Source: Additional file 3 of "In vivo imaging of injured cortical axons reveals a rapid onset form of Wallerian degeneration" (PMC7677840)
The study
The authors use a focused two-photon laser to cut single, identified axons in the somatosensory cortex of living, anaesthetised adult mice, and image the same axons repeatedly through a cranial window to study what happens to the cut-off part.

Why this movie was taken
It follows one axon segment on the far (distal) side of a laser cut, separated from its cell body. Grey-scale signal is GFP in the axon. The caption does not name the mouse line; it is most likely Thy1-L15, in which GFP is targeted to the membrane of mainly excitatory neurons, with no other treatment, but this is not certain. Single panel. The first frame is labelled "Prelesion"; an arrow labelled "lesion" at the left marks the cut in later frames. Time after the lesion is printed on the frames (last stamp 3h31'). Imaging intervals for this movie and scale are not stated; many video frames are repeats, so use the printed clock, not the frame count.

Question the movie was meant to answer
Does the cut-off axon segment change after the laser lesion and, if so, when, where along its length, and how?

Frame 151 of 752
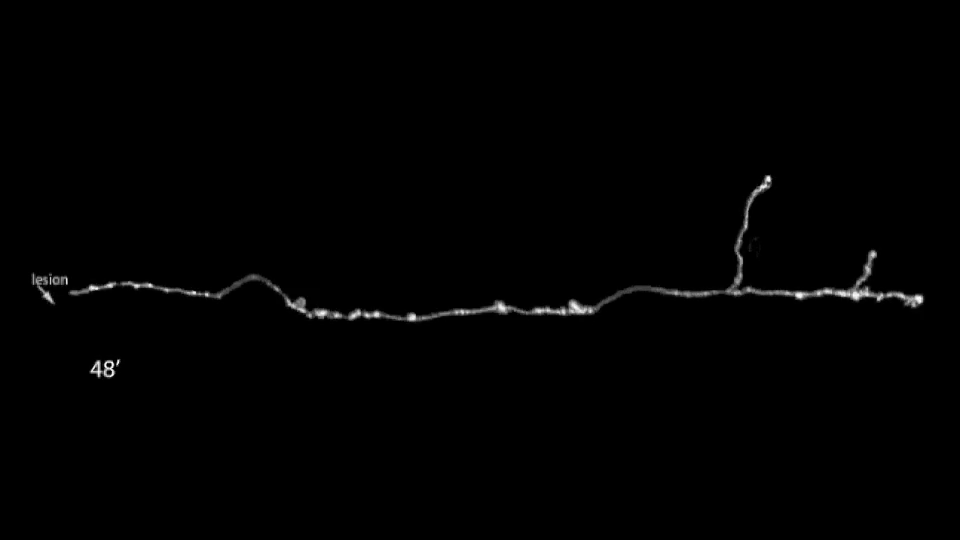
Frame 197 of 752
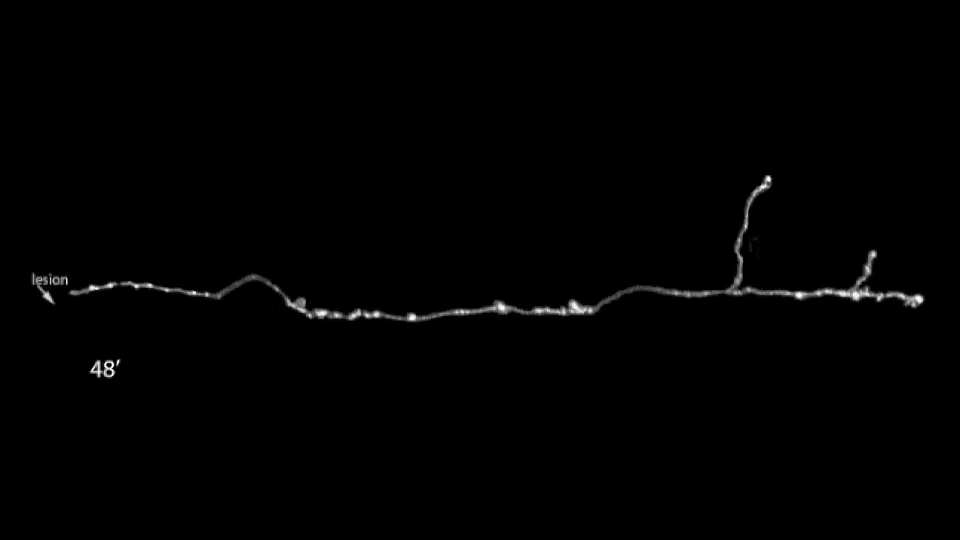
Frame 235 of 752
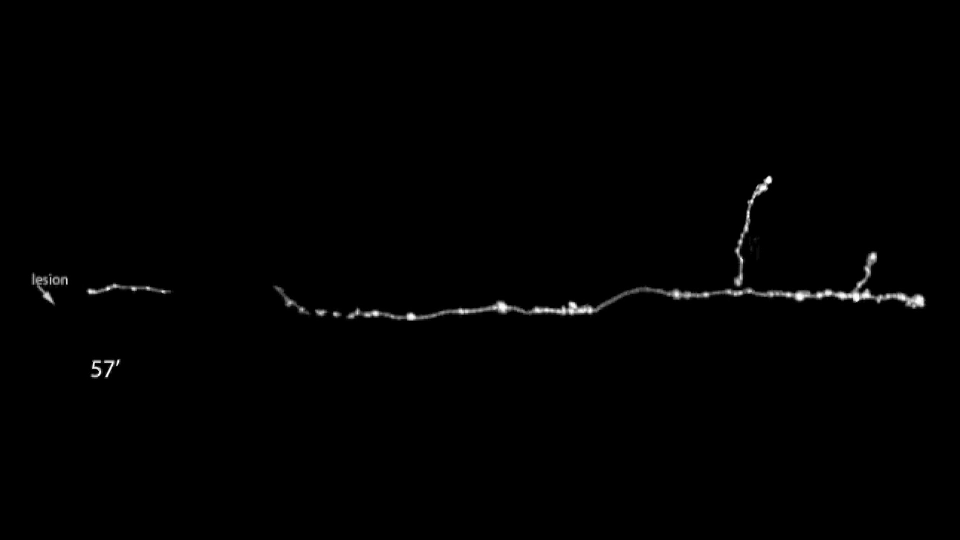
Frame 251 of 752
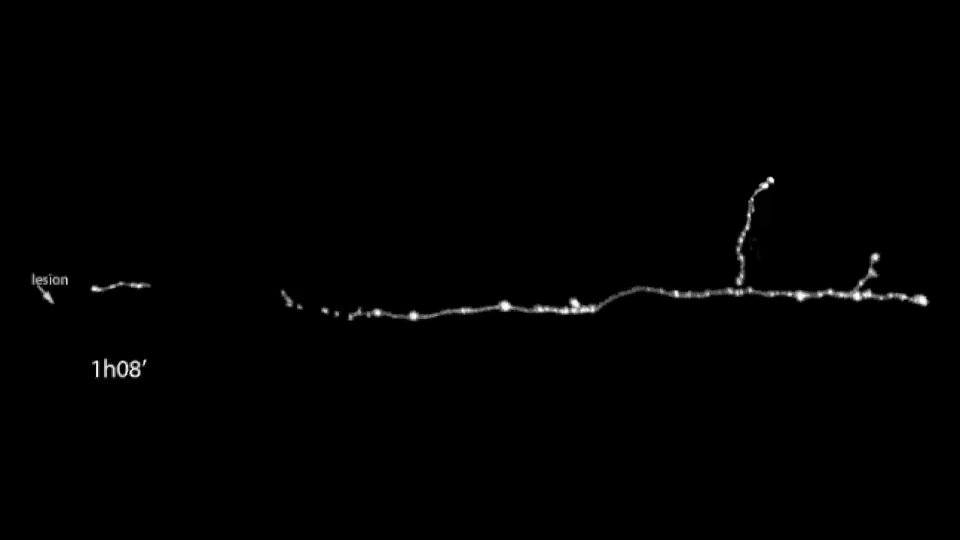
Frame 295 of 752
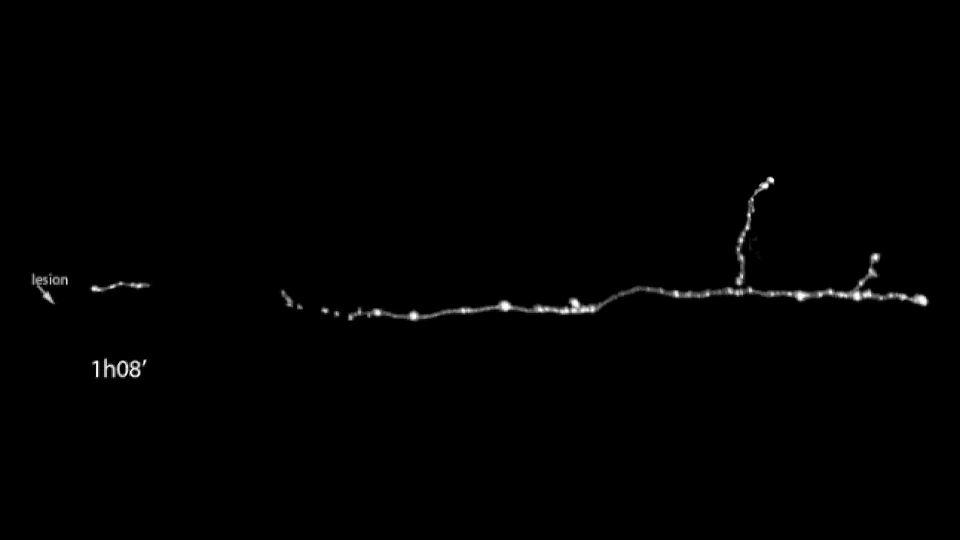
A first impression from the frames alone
Two separated bouts of breakage with a near-stationary boundary between them. Seen: between 48' and 57' the near-lesion zone breaks, and it is cleared by 1h31'. The surviving shaft then keeps its inner edge at nearly the same bouton-like swelling from 1h18' to 1h52', losing only a short taper, before most of the remaining shaft fragments by 2h14'. This is neither a steady front from the wound nor one uniform collapse. Inference: a wound-driven (calcium/calpain) domain with a limit, perhaps set by a large bouton or by resealing, is followed by a separate segment-wide programme such as SARM1-type energy failure. Other studies treat acute and Wallerian degeneration as distinct, but here they would follow each other within about an hour in one axon.

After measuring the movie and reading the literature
Cut axon breaks in two separated bouts
In one laser-cut mouse cortical axon, the third nearest the cut beaded within 24 minutes and broke up at about one hour. The break edge then nearly stopped for roughly an hour, near the limit of the early beading, before most of the rest fell apart.

What cannot be tested comes first: this is one axon in one movie, with no calcium, calpain, NAD or SARM1 readout, no scale and no raw stack. The proposed sequence of calcium/calpain then SARM1 is therefore untested.

What is seen is real. A cut axon might disappear as a front from the wound, or all at once; this one does neither. No shaft is lost up to 48'. At 57' about 40% of the near-lesion zone is gone, and it is almost cleared by 1h31'. The middle shaft stays fully covered to 1h52' and is three-quarters lost at 2h14'. Loss runs at 14 px/min, falls to 1.7, then returns to 11. Between 57' and 1h52' the inner edge creeps only from x=346 to x=379.

Three details change. The edge rests on a modest swelling, not a large one, and beads are what survive breakage, so that means little. The first bout is not a wound front: the hump disappears while a piece nearer the cut persists. The second bout has begun by 1h52' in the side branch and near the tip, and the middle shaft thins beforehand, so the pause is in breakage, not in degeneration.

One new measurement favours a domain. At 24', before any break, beading is deeper near the cut; in a window I chose (x 285-590) the sharpest change is at x=386. The match is approximate: it lies 40 px beyond the 57' edge, contrast is weaker at 48', and the hump, among the first parts lost, was smooth.

Artefact may exaggerate the loss. The background is exactly black, images were contrast-adjusted, dim stretches tended to go earlier, and some signal returned at 2h35' elsewhere. But another equally dim stretch stays visible until 1h52', and bright near-zone shaft visibly breaks into beads.

The simplest reading is staggered rapid-onset Wallerian degeneration. The paper counts 10 of 32 axons breaking first near the lesion, so this is a minority pattern, and Additional file 1b shows the opposite order. Its Fig. 1e-g plots near-lesion loss, a plateau and a collapse in another axon, without comment. Zebrafish axons are described as fragmenting in a saltatory way; spinal work recognises acute then Wallerian loss, and optic nerve work proposes both mechanisms distally.

A side point: the paper cites this movie for little fragmentation within 60 min, yet about 15% of the shaft is missing at 57'.

This is a new case of a known kind. The lead worth following is whether the early beading limit forecasts the stall in other axons.

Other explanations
1. Wound-driven domain (calcium/calpain) followed by a separate SARM1/NAD programme, about 18%. For: early beading concentrated in the near third. Against: the authors find membrane AAD negligible in cortex; breakage begins only after 48'; distal beading deepens over the same period; no molecular readout. Untested. 
2. Boundary set by a large bouton, about 5%. Against: the swelling is modest, smaller ones nearer the cut were lost; 45% (112') to 85% (68') of positions lie within 8 px of a bead, so the coincidence is uninformative. 
3. Boundary set by resealing: cannot be tested; no sealed moving tip is seen. 
4. Display or focus artefact explaining most of the near-zone loss, about 10%. For: background exactly 0; projected, contrast-adjusted and aligned images; the hump was dim (about 60-80 grey levels); proximal stump and wound bulb also leave the picture at 48'; coverage elsewhere rises again at 2h35. Against: an equally dim stretch (x 600-645, about 73) stays visible to 112'; bright near shaft (median about 171 at 48') broke into discrete beads at 57-78'; near-zone signal did not return. 
5. Sampling accident in one random continuous process, about 7%: intervals are 9-24 min around these events and n=1.

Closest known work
NEAREST: PMC7677840 (source, opened): same preparation; near-first axons counted and one two-step curve plotted without comment. PMC3780720 (opened, passages): zebrafish lateral-line axons, 500 um pieces; fragmentation timing varied, in some synchronous and in others 'saltatory'. Left as new: only the time-resolved stall in a cortical axon and its approximate match to a beading limit seen at 24', in 1 axon. 
PMC549193 (opened, passages): mouse peripheral nerve; sharp boundary between fragmented and intact axon, read as a fast travelling wave from fixed times, not a paused edge. 
PMC6588497 (opened, passages): review of spinal cord imaging; acute degeneration of limited extent, then Wallerian; the distinction in time was not clear-cut; retrograde loss often stops at a branch point. 
PMC5109185 (opened, passages): optic nerve crush; calpain activity limited to about 500 um; calpain inhibition only attenuates distal loss, and a Wallerian mechanism is proposed to add on the distal side. Closest to the reader's mechanism. 
PMC8612704 (abstract in search only): single-axon live imaging downstream of SARM1.

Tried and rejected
A fixed path traced on the 1' frame gave false gaps where the hump moved at 24-48'; replaced by a column maximum. Dimness as sole cause: there is a correlation with prelesion brightness (rho 0.45; 0.52 in x<380; 0.25 in x 380-925), but the equally dim second hump survives to 112'. Bouton as barrier: bead size and chance-coincidence checks do not support it. A break at the base of the tall branch at 57', suspected by eye, was not confirmed: minimum 122 at rows 262-284. Not run: a changepoint search over the whole axon. Scale could not be established, so no microns are given.

